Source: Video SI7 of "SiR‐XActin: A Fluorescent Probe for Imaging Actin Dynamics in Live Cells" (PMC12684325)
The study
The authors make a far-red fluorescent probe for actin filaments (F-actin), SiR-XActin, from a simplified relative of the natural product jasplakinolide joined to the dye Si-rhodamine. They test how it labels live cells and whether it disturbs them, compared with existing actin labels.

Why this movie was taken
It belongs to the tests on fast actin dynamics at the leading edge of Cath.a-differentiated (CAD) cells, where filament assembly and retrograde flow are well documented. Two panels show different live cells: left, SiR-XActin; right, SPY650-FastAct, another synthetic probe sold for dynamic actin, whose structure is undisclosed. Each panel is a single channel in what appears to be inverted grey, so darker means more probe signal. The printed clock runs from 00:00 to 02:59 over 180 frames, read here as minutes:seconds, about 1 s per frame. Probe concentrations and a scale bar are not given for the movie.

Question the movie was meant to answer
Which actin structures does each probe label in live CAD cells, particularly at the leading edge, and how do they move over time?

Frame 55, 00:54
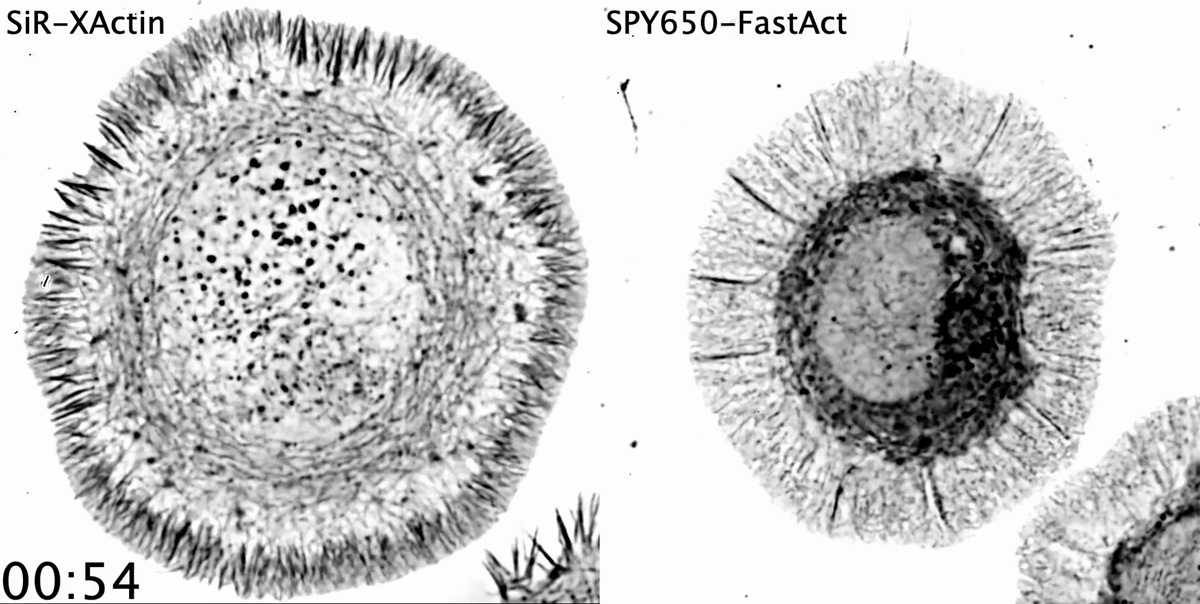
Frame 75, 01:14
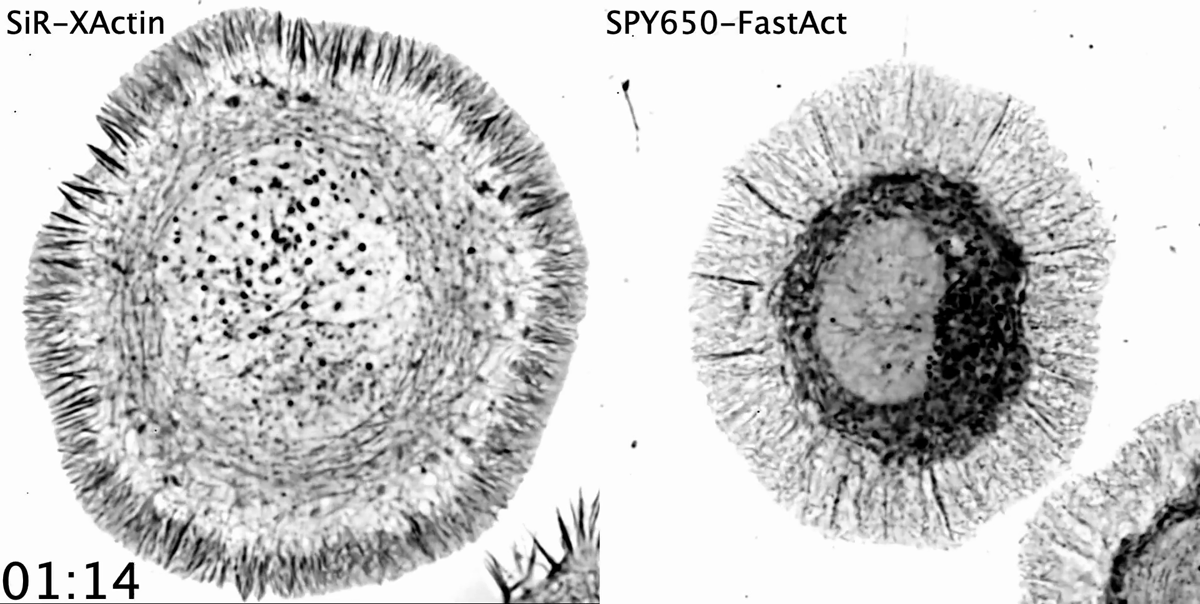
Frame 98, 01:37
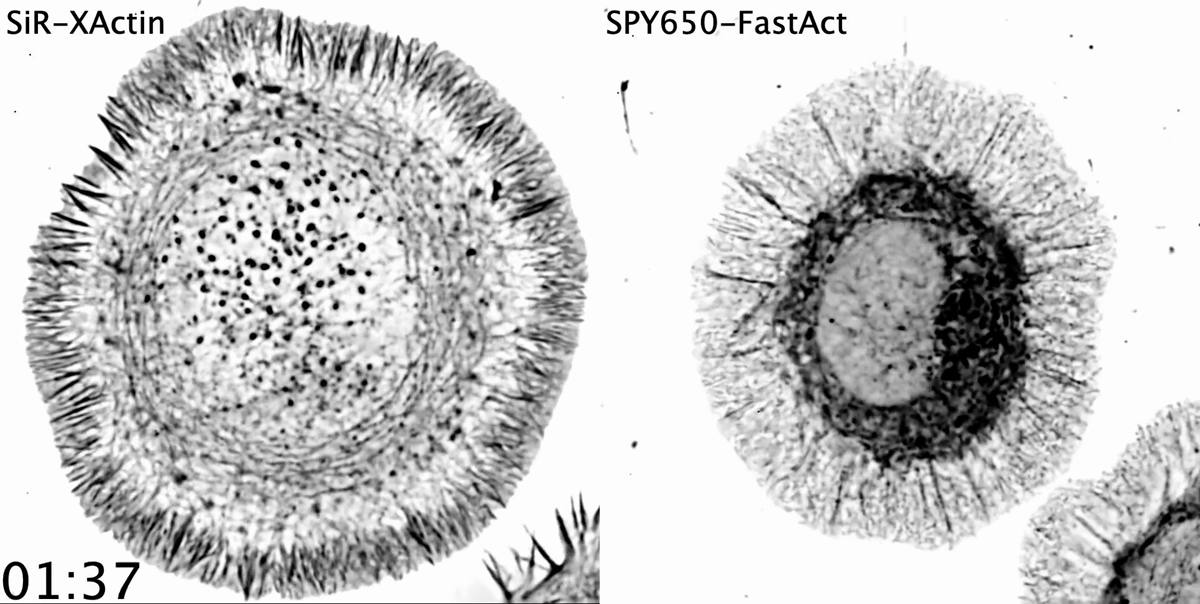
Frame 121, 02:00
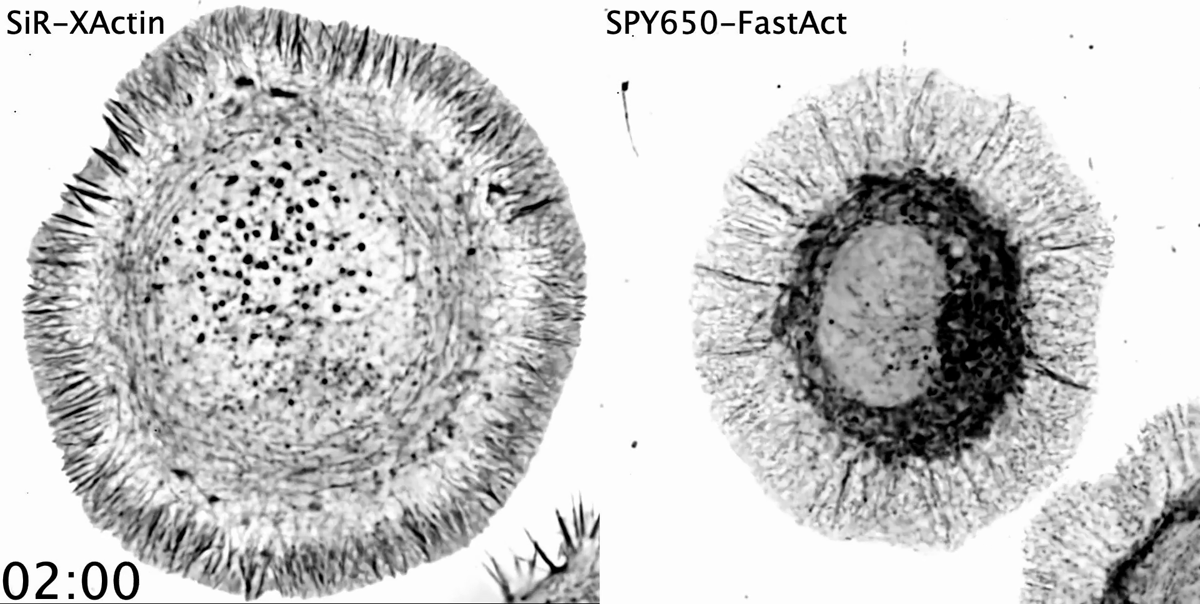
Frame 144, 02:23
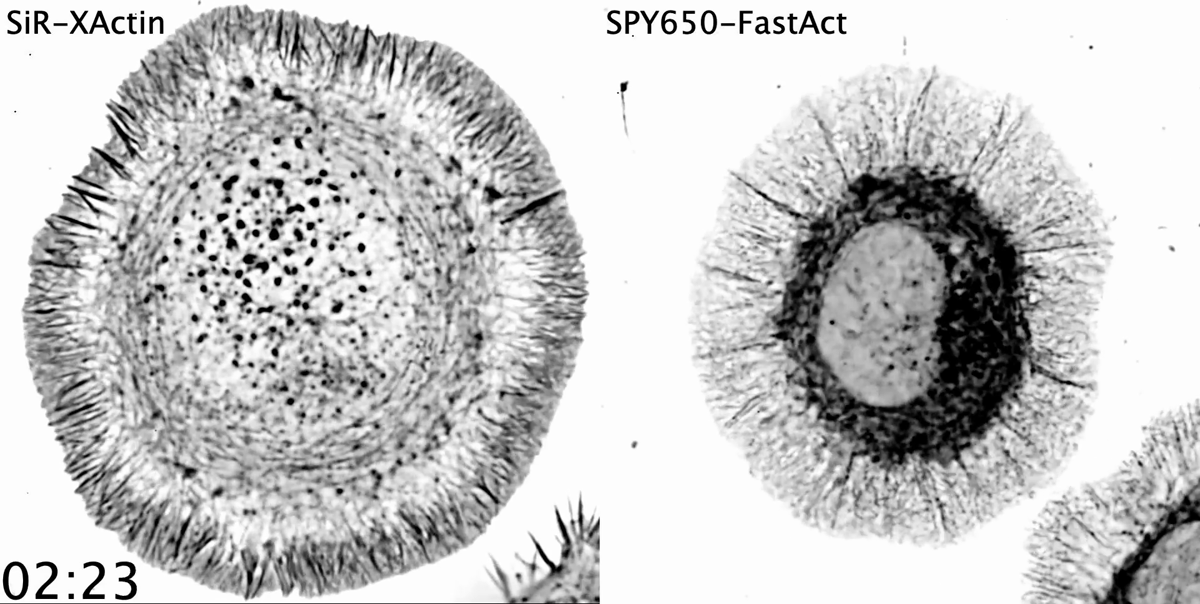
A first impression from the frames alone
Central puncta grow and multiply while rim assembly declines. Seen: puncta become larger, darker and more numerous, most clearly after about 01:30, while holding position. Over the same period peripheral flow falls and the coarse fringe becomes finer. Inference: the two actin populations may compete for monomer, so central foci gain as the lamellipodium loses. Alternatively, a jasplakinolide-type ligand may nucleate or stabilise central aggregates, or probe may build up in tethered vesicles. The opposite trends in one cell are not explained by the background.

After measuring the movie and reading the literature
Central actin spots swell as rim flow slows
In both of two cells stained with a new actin dye, nearly fixed actin spots under the cell centre swell over three minutes while inward actin flow near the edge slows, but a third cell with a different dye also slows without clear spot growth, so neither a link between the two changes nor a dye effect is shown.

What is missing comes first. There is no Lifeact-only or unlabelled cell under the same light, no z-stack and no raw data, so cause cannot be settled; and the flow slowing is not peculiar to the new dye, because the one FastAct cell slows by 27-30%.

What is seen: in the main SiR-XActin cell, spots under the centre stay put and swell. Dark area doubles, and 53 of 60 tracked spots grow, by a median 1.44-fold. They hardly multiply, and growth starts at the first frame. The fringe barely becomes finer. Rim flow falls from 0.55 to 0.22 px/s. Thus the reader was right on growth, position and flow, mostly wrong on number, and late on onset.

In Video SI8 a second cell carries both SiR-XActin and Lifeact-GFP. Most GFP spots coincide with dye spots (71-82%), although 37-45% of dye spots have no matched GFP spot. Spots brighten in both channels: 43 of 62 by dye, 37 of 45 by GFP. Hence, in that cell, growth is not only dye collecting in vesicles. Flow falls in three of four depth bands in both channels but not in the outermost. The effect is weaker than in the main cell.

So spot growth holds in 2 of 2 SiR-XActin cells and flow slowing in 3 of 3 cells. No wider group is claimed.

Artefacts are limited but not excluded. Background and whole-cell brightness are steady and central detail does not blur; neighbouring spots grow independently. Yet images were denoised and deconvolved, most spots saturate, and growth varies across the cell, so focus could add to apparent size.

The proposed monomer competition is untested and gains no support. The two trends anticorrelate only as trends; short-term changes do not. FastAct slows without spot growth, though its centre is too dark for a strong negative. Rim signal in SI8 even rises in the dye channel.

The nearest known work is jasplakinolide in growth cones, with exponential flow decay (2.99 min) and central actin build-up (PMC3281045). Our 172 s fit resembles it, but the dye had been present for two hours and washed out, so this is suggestive only. Imaging or handling stress is the leading cause.

The paper's Fig 5a and 5e show the spots; Fig 5d compares averaged flow and finds no difference. No passage found reports change within a recording. What is left as new is small: fixed, Lifeact-positive foci growing during imaging in two cells.

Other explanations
1. Monomer competition between foci and rim. For: opposite trends, r=-0.92. Against: both are monotonic; ten-frame differences correlate -0.004, cubic residuals +0.24 (wrong sign); flow half-change at frame 66 precedes puncta at 82; FastAct slows without measurable spot growth; XActin rim signal rises in SI8. Not shown, 15%.
2. Focus drift. Against: central fine detail rises rather than falls (14.6 to 16.2), neighbours' growth is unrelated (r=0.02), and focus cannot slow flow. For: growth depends on x (rho -0.34, p=0.008), three-neighbour correlation 0.22 (p=0.10), small central fibres fade by eye, saturated spots widen, no z-stack. Also in SI8 fine detail rises early (5.6 to 6.4), which a focus change could give. May contribute; sole cause of growth 15%.
3. Display or processing. Denoise.ai and Richardson-Lucy were used. Outside background (2.0) and whole-cell mean (75-77) are constant, though central median rises 41 to 45. Sole cause 5%.
4. Probe in vesicles: GFP growth argues against it for matched spots, but unmatched dye spots could be vesicles, and actin-coated endosomes are possible. 10-15% for a substantial part.
5. Podosomes, endocytic foci or dorsal protrusions seen end-on: identity cannot be told.
6. Flow-method bias: an inner FastAct band stays flat (0.22 to 0.25), and 8-frame subsampling of the main movie recovers the known decline, so the method does not impose slowing.

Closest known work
Nearest: PMC3281045 (opened), jasplakinolide on Aplysia growth cones. Same: exponential flow decay over about 3 min with central actin build-up and proposed monomer depletion. Differs: acute 500 nM drug, filaments swept into the transition zone, edge retraction; not fixed spots under the cell centre, no weak-binding probe. Left as new: only the within-recording growth of fixed, Lifeact-positive foci in SiR-XActin CAD cells, in 2 cells.
PMC3206032 (opened): ventral F-actin spots and waves in U2OS. Same: ventral actin independent of the edge. Differs: transient, moving; no link to slower rim flow in passages read.
PMC5299216 (abstract only): jasplakinolide strongly slows retrograde bead motion on lamellipodia; no puncta.
PMC6611809 (abstract only): jasplakinolide described as nucleating and stabilising F-actin in vitro.
PMC12684325 (source, opened in passages): shows the images, not the trend.

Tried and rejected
SI8 colocalisation at an assumed 400-px pitch gave chance overlap; the offset is 405 px, -1 px, set at frame 12 and valid at the other frames, so the first is discarded. SI8 flow in a check was quantised at 0.11 px/s and only one of two bands fell; redone with sub-pixel steps plus controls in a check, where the outermost band still shows no fall. Detrended coupling found no link. Dead-pixel gain reference inconclusive. FastAct nuclear-zone spots flat (rho 0.11, 0.05), and over the whole centre spot area falls (rho -0.92) while mean brightness rises 159 to 169; saturation and few spots make this a weak negative. SI8 spot counts rise modestly, 164 to 191 (dye) and 125 to 156 (GFP), so 'multiply' may be partly right there, and SI8 dye-spot area plateaus after about frame 10. A check gave no output and was rerun as a check.

